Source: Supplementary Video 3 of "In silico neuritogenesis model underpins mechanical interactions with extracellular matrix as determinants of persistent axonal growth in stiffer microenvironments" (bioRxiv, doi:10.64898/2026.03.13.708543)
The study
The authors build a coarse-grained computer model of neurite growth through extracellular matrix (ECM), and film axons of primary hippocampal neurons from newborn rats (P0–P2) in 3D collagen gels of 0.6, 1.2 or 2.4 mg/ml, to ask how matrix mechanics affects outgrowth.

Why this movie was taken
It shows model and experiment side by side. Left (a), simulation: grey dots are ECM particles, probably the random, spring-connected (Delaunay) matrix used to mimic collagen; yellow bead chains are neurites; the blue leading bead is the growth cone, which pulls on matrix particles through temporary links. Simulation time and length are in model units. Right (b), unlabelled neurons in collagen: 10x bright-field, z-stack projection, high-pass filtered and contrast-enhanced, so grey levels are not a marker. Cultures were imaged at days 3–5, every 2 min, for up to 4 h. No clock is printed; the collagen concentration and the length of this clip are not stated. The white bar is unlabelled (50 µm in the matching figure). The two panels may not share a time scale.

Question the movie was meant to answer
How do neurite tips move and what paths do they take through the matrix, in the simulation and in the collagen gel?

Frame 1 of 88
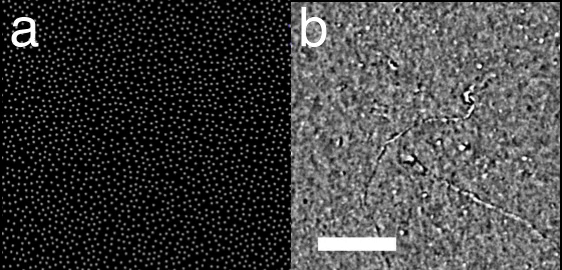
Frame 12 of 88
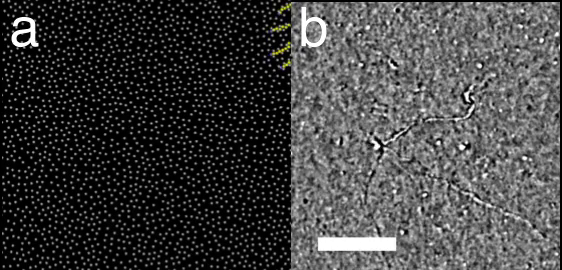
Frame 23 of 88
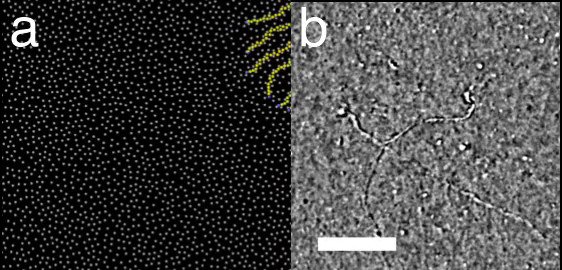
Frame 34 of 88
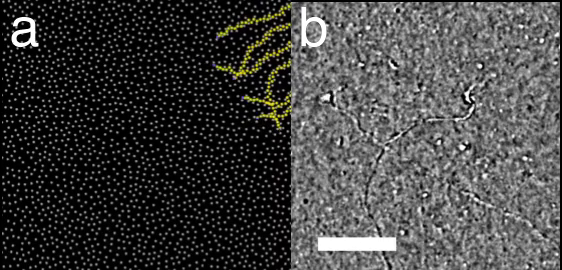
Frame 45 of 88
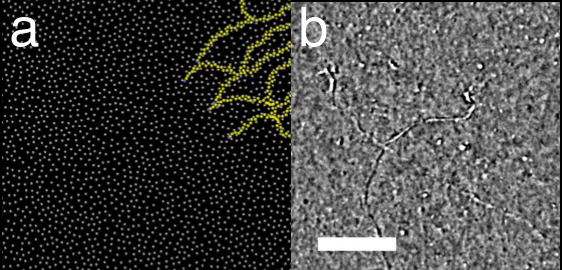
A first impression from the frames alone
The cone advances without visible pulling, so adhesion-independent (amoeboid-like) growth fits as well as the clutch explanation. Seen: the cone rounds, spreads, splits and lengthens as it advances. The crossed axon is not displaced, the shaft keeps its bends instead of straightening, and nothing recoils. Established (from memory): Santos et al. 2020, Cell Reports, reported that CNS axon growth in 3D matrices is amoeboid and independent of adhesions. Inference: my notes assumed fibre-gripping traction, but these frames do not demand it. The model, by contrast, leaves matrix particles drawn backward along its chains, so the two mechanisms predict different matrix displacement. The collagen is unresolved, so weak or local pulling could be missed.

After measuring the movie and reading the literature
Axon tip advances without clearly pulling its surroundings
In one filmed nerve fibre growing through collagen, no steady drag of the gel texture toward the tip was seen, but the movie cannot measure the gel close to the tip, so it does not tell gripping from non-gripping growth.

The tests that would decide between gripping and adhesion-free growth, which are gel motion right beside the cone and growth under adhesion or myosin blockade, cannot be run on this movie. What follows concerns one axon and one crossing.

The visual impression of the first reader mostly holds. The cone rounds, spreads and splits as it advances, with about 131 µm of tracked path by frame 54, an ordinary speed for this study. It is then hidden by the panel letter, so the stated range of 1-88 is really about 1-54 for the cone.

The static background texture (correlation 0.80 with frame 1 at the end) allows its motion to be measured. With moving structures masked, inward motion at 15-26 µm exceeded the null in 0 of 10 intervals. At 9-15 µm only 5 of 10 intervals were usable, none during the crossing, and 2 of those 5 did show inward motion beyond the null (0.054 and 0.162 µm); the mean was 0.03 ± 0.03 µm. An artificial pull peaking at 0.32 µm was recovered, but it moved the texture at every depth, whereas the image projects 160 µm. Long-range contraction is therefore unlikely; nearby pulling is untested and may be glimpsed once.

The crossed axon is not plainly deflected, but 'not displaced' is established only to about 1 µm: 4 of 16 points sit 0.5-0.96 µm toward the growth direction. I read this as more likely an overlap effect, because it is about a pixel, its onset varies, and a passing lump made a false 1.35 µm shift elsewhere. Nor can a projection show that the axons touched. Shaft bends persist in 4 of 5 rows and 6 of 6 later rows, which a shaft held by gel would also do.

The model does draw particles toward the chain's base in panel a. With the paper's 0.8 µm neurite this is about 0.1-0.5 µm, under one pixel of the collagen panel and mostly confined to distances we could not measure. The contrast between model and experiment is thus not a test.

The paper plots matrix deformation only for simulations and never collagen motion around axons. The nearest paper opened already states that hippocampal cones pull weakly in time and space, intermittently and locally, on 2D gels. The absence of visible pulling is best treated as a detection limit. What remains is a caution: tracks that fit a traction model do not show traction in this gel.

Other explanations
(a) Adhesion-independent (amoeboid-like) advance: not excluded and not supported; shape changes are common to adhesive cones and no adhesion test exists here. I give it no odds from this movie. (b) Weak, intermittent clutch traction: fits the model scale and the inward interval 43-48; untested. The detection-limit explanation covers both (a) and (b). (c) Local pushing or contact with the crossed axon: could give the sub-micrometre shift. (d) The shift is an overlap or contrast artefact of the new shaft or of the lump moving along the crossed axon: more likely than a real shift (about 75%), since a lump made a false 1.35 µm shift elsewhere. (e) Crossing at another depth: a projection cannot show contact. (f) Bends held by the gel: persistent bends do not exclude tension.

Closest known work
Nearest opened: PMC4624864, traction from DRG cones on 2D gels, which states that small rat hippocampal cones make intermittent, localized traction parallel to the axon. Same: little, intermittent pulling by hippocampal cones. Differs: 2D, force measured with beads. Left as new: only an underpowered null for one axon in 3D collagen. PMC3765352 (opened): hippocampal cones and neurites cross PDMS ridges; filopodia paxillin-negative, later crossings paxillin-positive; no matrix motion. PMC11524947 (opened): active-fluid model covering amoeboid migration and axon outgrowth, differing in adhesion pattern; theory. PMC10376711 (opened): review of integrin-FAK in outgrowth. PMC4909212 (abstract only): 3D reflectance traction microscopy in collagen with cancer cells. Santos et al. 2020 (named by the first reader): not found in 3 searches, so a lead from memory and not a basis for any claim here.

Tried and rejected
Unmasked windows near the cone: inward in 3 of 10 intervals, rejected because the cone moves inside them. Ahead-versus-behind dipole test: ahead measurable in 5 of 10 intervals, mean -0.04 µm (away from the cone), too few pixels to use. Crossed-axon tracking without drift correction: smaller, inconsistent shifts, superseded. Other movies as controls: no cells. Model scale: two estimates disagree (6.4-12.8 px per neurite diameter from density, about 2.9 from bead spacing), so a range is used. Not run: adhesion or myosin blockade, beads or reflection imaging, single-plane data; none can be done from this file.

